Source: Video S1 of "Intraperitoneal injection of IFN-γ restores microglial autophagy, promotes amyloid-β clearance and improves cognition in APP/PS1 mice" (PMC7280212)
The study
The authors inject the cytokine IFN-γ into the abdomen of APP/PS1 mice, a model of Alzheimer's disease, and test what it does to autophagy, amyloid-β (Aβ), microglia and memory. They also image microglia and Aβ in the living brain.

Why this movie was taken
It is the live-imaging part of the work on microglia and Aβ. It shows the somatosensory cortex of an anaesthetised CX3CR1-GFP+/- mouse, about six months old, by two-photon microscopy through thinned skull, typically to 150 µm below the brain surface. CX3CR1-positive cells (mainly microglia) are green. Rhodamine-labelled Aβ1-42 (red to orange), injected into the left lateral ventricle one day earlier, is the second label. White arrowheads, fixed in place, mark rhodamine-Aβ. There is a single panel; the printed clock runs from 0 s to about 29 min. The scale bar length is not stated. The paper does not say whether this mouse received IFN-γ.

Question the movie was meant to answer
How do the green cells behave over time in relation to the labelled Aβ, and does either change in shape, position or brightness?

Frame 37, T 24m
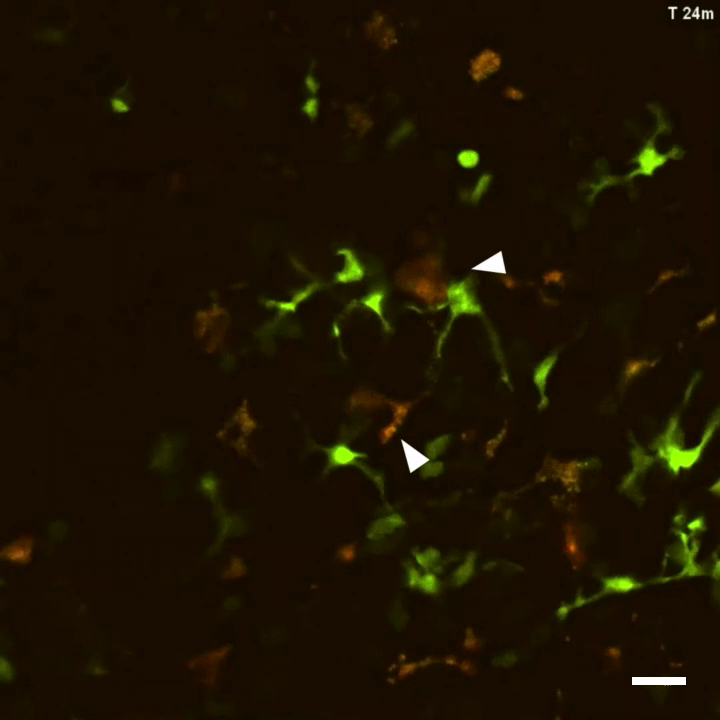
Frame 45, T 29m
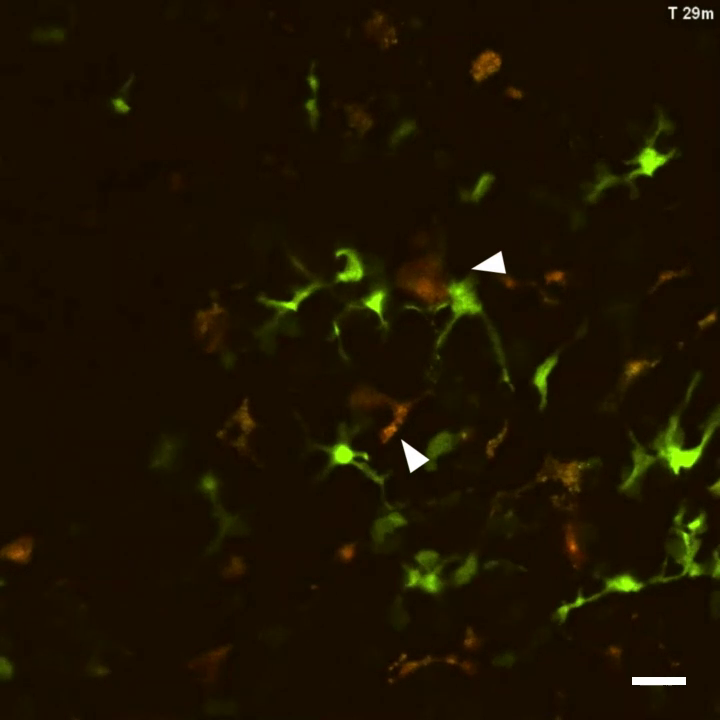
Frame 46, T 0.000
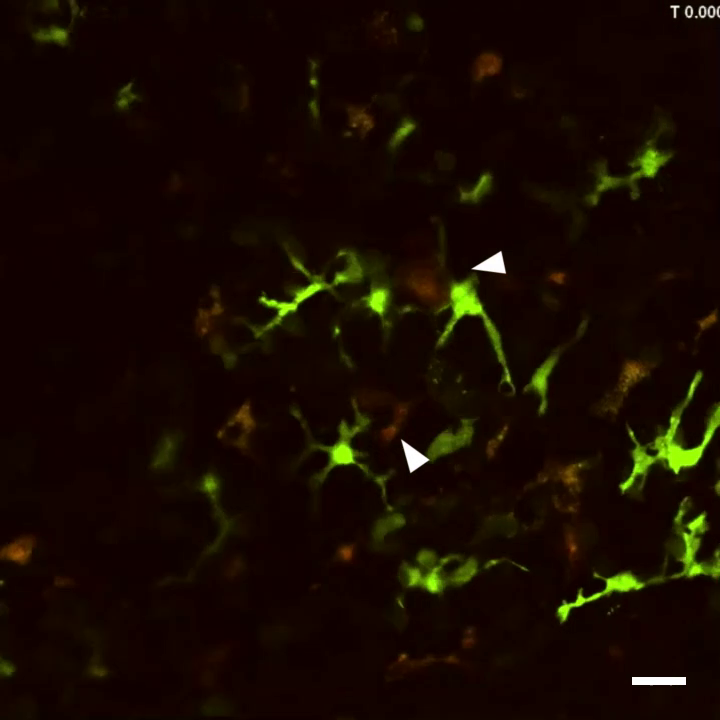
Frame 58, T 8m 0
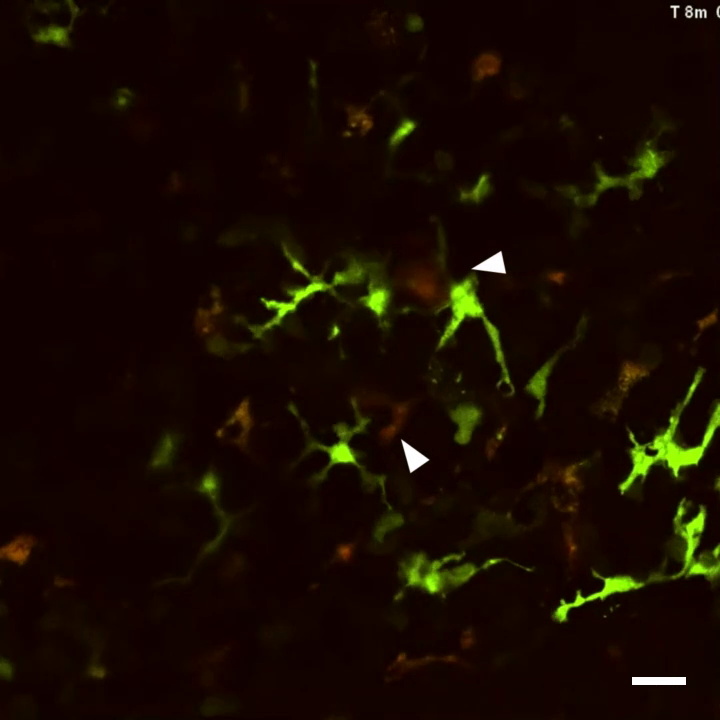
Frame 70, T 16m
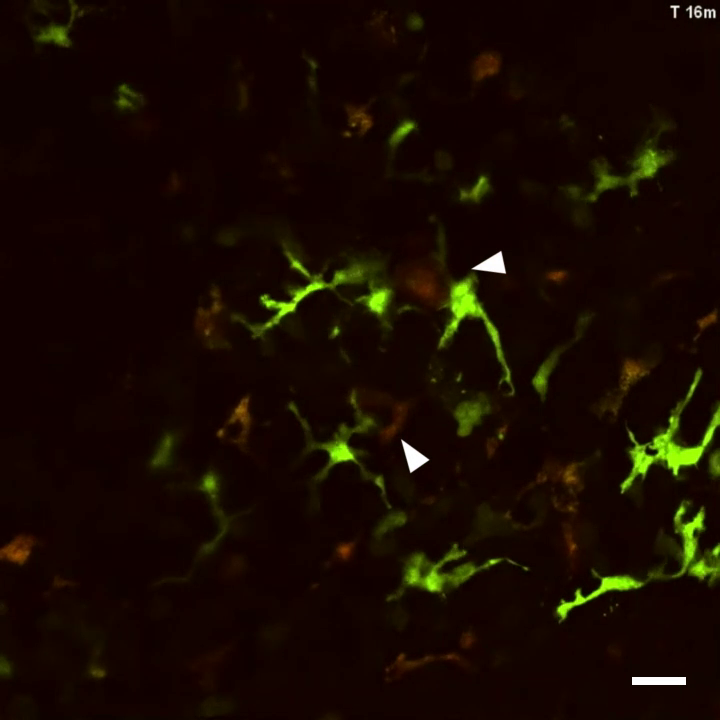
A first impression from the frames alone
A second type of GFP cell pinches, crawls away from an Aβ deposit, then settles beside a cluster of puncta. Seen: from about frames 24-42 the cell appears as two lobes with a gap. The far lobe swells as the near one shrinks (34-45). In the second recording the elongated body draws in its rear, becomes compact by about frame 58, then stalls as a lobed body beside small GFP puncta. The arrowhead hides part of the early shape. Known: CX3CR1-GFP also labels monocytes and border macrophages, which can crawl in an amoeboid way. Inference: bulk passing through a waist could mean squeezing through a narrow gap, and the stop at the puncta could be arrival at a target or chance. The dim GFP and whole-body travel separate it from the anchored microglia.

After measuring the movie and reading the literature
A smooth brain immune cell crawls, then stops
In a living mouse brain, one smooth green immune cell (1 cell, 1 movie) crawled about 22 micrometres and then stopped, while branched microglia around it stayed in place; its path showed no preference for or against the labelled amyloid.

First, what cannot be settled: cell type, the narrow gap and the stopping target all lack a marker or raw z-stack, and the one test of direction came out against avoidance of Aβ. What follows rests on one cell in one of two movies.

Most green cells here are branched microglia that hold position while their processes move. One smooth, branchless GFP-positive body beside the lower arrowhead travels as a whole.

The motion is real. In-plane drift is at most 0.4 px, even across the splice. In the two moving intervals (frames 34-45 and 46-58), 5 of 91 and 5 of 100 field tiles change strongly, and all ten overlap this cell. It covers about 22 µm net, at about 1 µm/min while moving, then stays put for 17 min while pushing out new lobes. I do not claim its small shift in frames 1-24.

In frames 24-45 it looks like two lobes, and one grows as the other shrinks (r = -0.94); the dip between them never reaches background. That fits bulk flowing through a waist. Against it, the arrowhead touches the waist and summed brightness is not conserved, so two overlapping cells remain possible.

"Away from an Aβ deposit" holds only for the arrowed deposit (+5 µm). Of 23 red objects, the cell came nearer to 11 and went farther from 11. It did touch a small red spot (frames 41-46), but random directions pass as close 32% of the time. Uptake of the spot is not shown: 17 of 45 and 8 of 45 other red peaks fade as much. The trailing edge is just off the spot in frames 82 and 88.

"A second type of cell" is untested. The speed is far above the average 3.1 µm/h near laser lesions, though that came from 4-hourly sampling, and below the 7.7 µm/min of crawling CD45+ cells in infected brain. CX3CR1-GFP does not separate microglia from infiltrating macrophages. I give the two nearly equal weight. The faint rounded body where it stops could be a neuron or vessel.

The paper says the cells encircle and phagocytose Aβ; no crawling cell is described in the passages read, or seen in Fig. 4, Fig. S6 or Video S2. The nearest known work shows reactive myeloid cells in prion-infected slices migrating and pausing on neurons. What is left as new is one in vivo example near labelled Aβ: a known kind of behaviour.

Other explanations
1. Focus change through a tilted static cell, or two cells at different depths (about 10-15%). For: green processes sharpen and red deposits dim over recording 1 and the splice; the waist is partly hidden; lobe sum not conserved. Against: in both intervals only tiles on this cell fall below 0.7; continuous rear retraction in recording 2.
2. Large lamella or pouch of an out-of-plane microglion rather than a whole cell (about 10%, overlapping the microglia share). For: other smooth dim bodies in the field. Against: the whole visible body is displaced with no visible link.
3. Intravascular patrolling monocyte (about 10%, inside the 50% non-microglia share). For: no vessel dye; a round bright body appears and vanishes in frames 37-42. Against: reported patrolling speeds are mostly about 5-36 µm/min, though 0-2 µm/min occurs in confined crawling, and the shape is broad and irregular.
4. Movement away from Aβ (under 5%) or toward the red spot (about 10%): 11 vs 11 objects, chance contact 32%.
5. Uptake of the red spot (about 10%): red excess falls to 0.35, then 0.17, of its start, but 17 of 45 and 8 of 45 other red peaks fall as far. Not shown.

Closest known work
Nearest: PMC12782555 (passages opened): reactive Cx3cr1/EGFP myeloid cells in cortical slices of prion-infected mice migrate and pause in body-to-body contact with neurons. Same: whole-body movement and pausing. Differs: slices, prion disease, many cells, neurons identified. Left as new: only one example in vivo, minute-scale, one day after labelled Aβ.
PMC10629543 (passages opened): 15 of 272 microglia mobile over 24 h in normal adult cortex, mean 24 µm; IFN-γ promotes migration in males; in Cx3cr1-eGFP mice moved microglia and infiltrating macrophages could not be told apart. Differs: 12-h interval, no Aβ.
PMC13476746 (passages opened): microglia move to laser lesions at 3.1 µm/h; no Aβ.
PMC9765297 (passages opened): infected microglia stay put; CD45+ cells crawl at 3.4-7.7 µm/min in infected brain.
PMC8485030 (passages opened): review of patrolling monocytes, including amyloid in brain veins.

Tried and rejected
In-plane drift or splice shift: at most 0.4 px. Global focus change as sole cause: only tiles on the cell drop in both moving intervals. Avoidance of Aβ: 11 of 23 nearer, 11 of 23 farther. Attraction to Aβ: path no closer than 32% of random directions; random starts at similar distance pass within 4.5 µm in 22%. Uptake: not beyond other red peaks (the 45 peaks were not screened for nearby green cells). Early travel (frames 1-24): dropped. Half-maximum centroids of anchored cells were unstable because boxes held moving parts; replaced by tile correlation. A red/green slope fit failed on an ill-placed box. S2 tile scan found low-correlation areas, later pairs especially; by eye these look like process and punctum changes.

